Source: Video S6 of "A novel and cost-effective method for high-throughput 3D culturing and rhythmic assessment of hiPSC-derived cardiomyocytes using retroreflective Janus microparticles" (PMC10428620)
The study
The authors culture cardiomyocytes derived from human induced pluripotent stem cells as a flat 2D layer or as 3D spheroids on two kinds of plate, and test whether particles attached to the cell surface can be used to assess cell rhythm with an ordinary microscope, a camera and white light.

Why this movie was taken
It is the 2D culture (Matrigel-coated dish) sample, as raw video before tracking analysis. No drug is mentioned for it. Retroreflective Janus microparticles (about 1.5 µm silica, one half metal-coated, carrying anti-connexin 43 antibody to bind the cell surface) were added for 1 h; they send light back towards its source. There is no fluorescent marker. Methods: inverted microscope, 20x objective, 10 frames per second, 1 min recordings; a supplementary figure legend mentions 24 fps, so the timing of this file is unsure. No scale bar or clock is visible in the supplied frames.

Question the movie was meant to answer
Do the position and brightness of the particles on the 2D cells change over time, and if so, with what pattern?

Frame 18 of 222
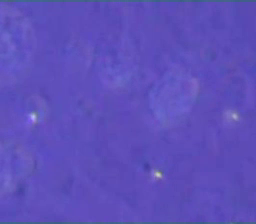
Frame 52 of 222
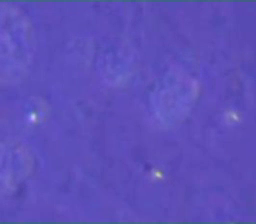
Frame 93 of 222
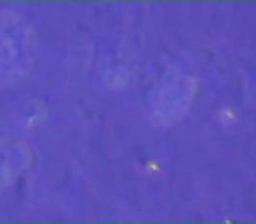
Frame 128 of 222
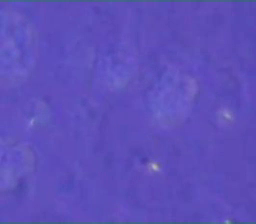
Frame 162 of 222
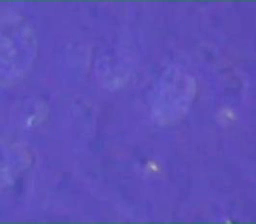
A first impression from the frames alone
The lower site follows an open loop each beat, so the layer does not shorten and re-lengthen along one path. From rest, the lower particle first steps sideways toward the left of the field (18-19). It then moves outward (38), swings inward (57, then 76, 93, 128) and returns by a different route (45, 64, 102). The kymograph repeats the outward dip, fast inward swing and slow return in every cycle. One contractile element pulling against one spring would give a nearly straight out-and-back path. A loop needs at least two pulls with different directions and timing, or a strongly viscous return. The loop's area and sense of rotation could be a compact readout of how neighbouring cells hand over force. A simple beat count or displacement amplitude would discard this.

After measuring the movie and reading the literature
Heart-cell patch is stretched, then squeezed, each beat
In one recording of a flat layer of beating human heart cells, tracked spots take a different way out and back, because the small patch in view is first stretched and about half a second later squeezed on all 11 beats measured; why this happens was not tested, but cells pulling on each other at different times would explain it.

Limits first. There is one 2D recording, no calcium, voltage, force or depth signal, and no fixed particle on bare dish. The path is seen; its cause is not tested.

The observation holds. In 11 of 11 beats the lower particle steps about 4 px left, moves about 3 px outward, swings about 11 px inward and returns by another route; its loop area is 12.6 ± 1.8 px² against rest jitter below 0.2 px. It is not special: the left and right particles loop in the opposite sense, and 5 of 8 tracked sites, two of them particle-free, exceed twice the straight-path null. Three nuclei do not.

Beneath the loops lies a two-step deformation. The tracked patch is stretched to +4.8 ± 0.3% in area, then compressed to -7.3 ± 0.6%, in 11 of 11 beats, whichever site is left out. Of site pairs, 23 of 28 follow this, and of triangles 39 of 45; these share sites. Against a uniform patch, five pairs do not follow, three of them involving the left particle, and a single affine strain explains only 62% and 80% of the relative motion. The bursts are 5.29 ± 0.11 frames apart with free windows, 5.51 ± 0.28 by threshold; my earlier jitter of 0.07 was too small because its windows were fixed. At 10 fps, supported by the match to the paper's 1725 ms period, this is about 0.53 s.

Stage motion cannot give strain or opposite senses. A single element with viscous return should not carry the patch through rest into compression. So 'two pulls with different directions and timing' is supported as inference, about 75%. That loop area reads out how neighbours hand over force is untested. I lean towards near-synchronous contraction in which neighbours win first and relax first, since the first burst is near-simultaneous at all eight sites and the paper's 2D trace is raised for a similar 0.5-0.6 s. Late activation of the patch remains possible.

Neither of two spheroid movies shows a clear open loop; one S4 particle is nearly straight (minor/major 0.10). They are not matched controls. S7 is the same recording.

The source paper plots only scalar magnitude and period (Figs. 9, 10, Table S5); Fig. S4's image could not be opened. PMC7511828 already reports uneven contraction order and suggests passive stretching in hiPSC-CM sheets. What remains is a measured, few-cell example of a known kind.

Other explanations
1. Single contractile element with viscous return, about 10%. For: the last return is slow and roughly exponential. Against: the patch goes from stretched, through rest, to compressed in 11/11 beats, which an overdamped recoil does not do. A force model was not fitted.
2. Out-of-plane motion or particle tilt faking the path, about 7%. For: the left particle's peak falls from about 170 to 60-90 each beat. Against: particle-free structures give the same strain signs. Tissue moving in depth was not measurable.
3. After-contraction of the same cells, about 5%. Against: the first event in the patch is stretch. Untested for cells outside the field.
4. Stage or camera motion, about 2%. Against: opposite loop senses and real strain. The bare-dish particle test named by the first reader could not be run.
5. Video compression, repeated or looped frames, about 1%. Against: frames 52 apart differ by at least 2.3 grey levels with slow brightness drift; loops keep their sign in beats with and without the extra jumps near frames 52, 104, 156, 208.

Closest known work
PMC7511828 (opened, passages) is nearest: hiPSC-CM sheets, field potential plus motion vectors at 150 Hz. Contraction starts at multiple sites out of electrical order, relaxation starts at the centre, and the authors suggest the central region may be passively stretched. Same: uneven timing and suggested passive stretch in an unpaced layer. Left as new here: a measured stretch-then-shortening sequence of one patch of a few cells, and loops of opposite sense at different sites; not found in the passages read.
PMC6895104 (opened, passages): DIC of beating cardiomyocytes; compressive strain at the contraction centre with tensile strain beside it, several origins with different timing. Same: tension beside compression. Differs: no stretch-then-shortening of one patch in the passages read.
PMC12141862 (opened, passages): 'displacement trajectories' are angles at peak contraction, not paths over time.
PMC10716988 (not opened; abstract): early shortening then rebound stretch in dyssynchronous ventricles.
PMC13574337 (not opened; abstract): heterogeneity between sarcomeres inside hiPSC-CMs.

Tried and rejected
Rejected: stage motion, repeated footage, particle-only glint, single spring with viscous return as the only cause. My own corrections: the lag jitter of 0.07 frame came from fixed windows; free windows give 0.11 and a threshold gives 0.28. The big nucleus loop, like those of the top-left and mid nuclei, is within twice the single-beat null and is not counted. Came out against: 5/28 pairs and 6/45 triangles do not follow stretch-then-shortening; affine R² only 0.62 and 0.80; 0/2 spheroid movies show a clear open loop. No distance-from-frame-1 trace of the 3 particles convincingly matched Fig. 9c, so that figure is not claimed to come from this file. Event-2 timing for the mid nucleus, big nucleus and left particle may include the start of the return, so no wave direction or speed is claimed. Several spheroid tracks were too small or noisy to use.

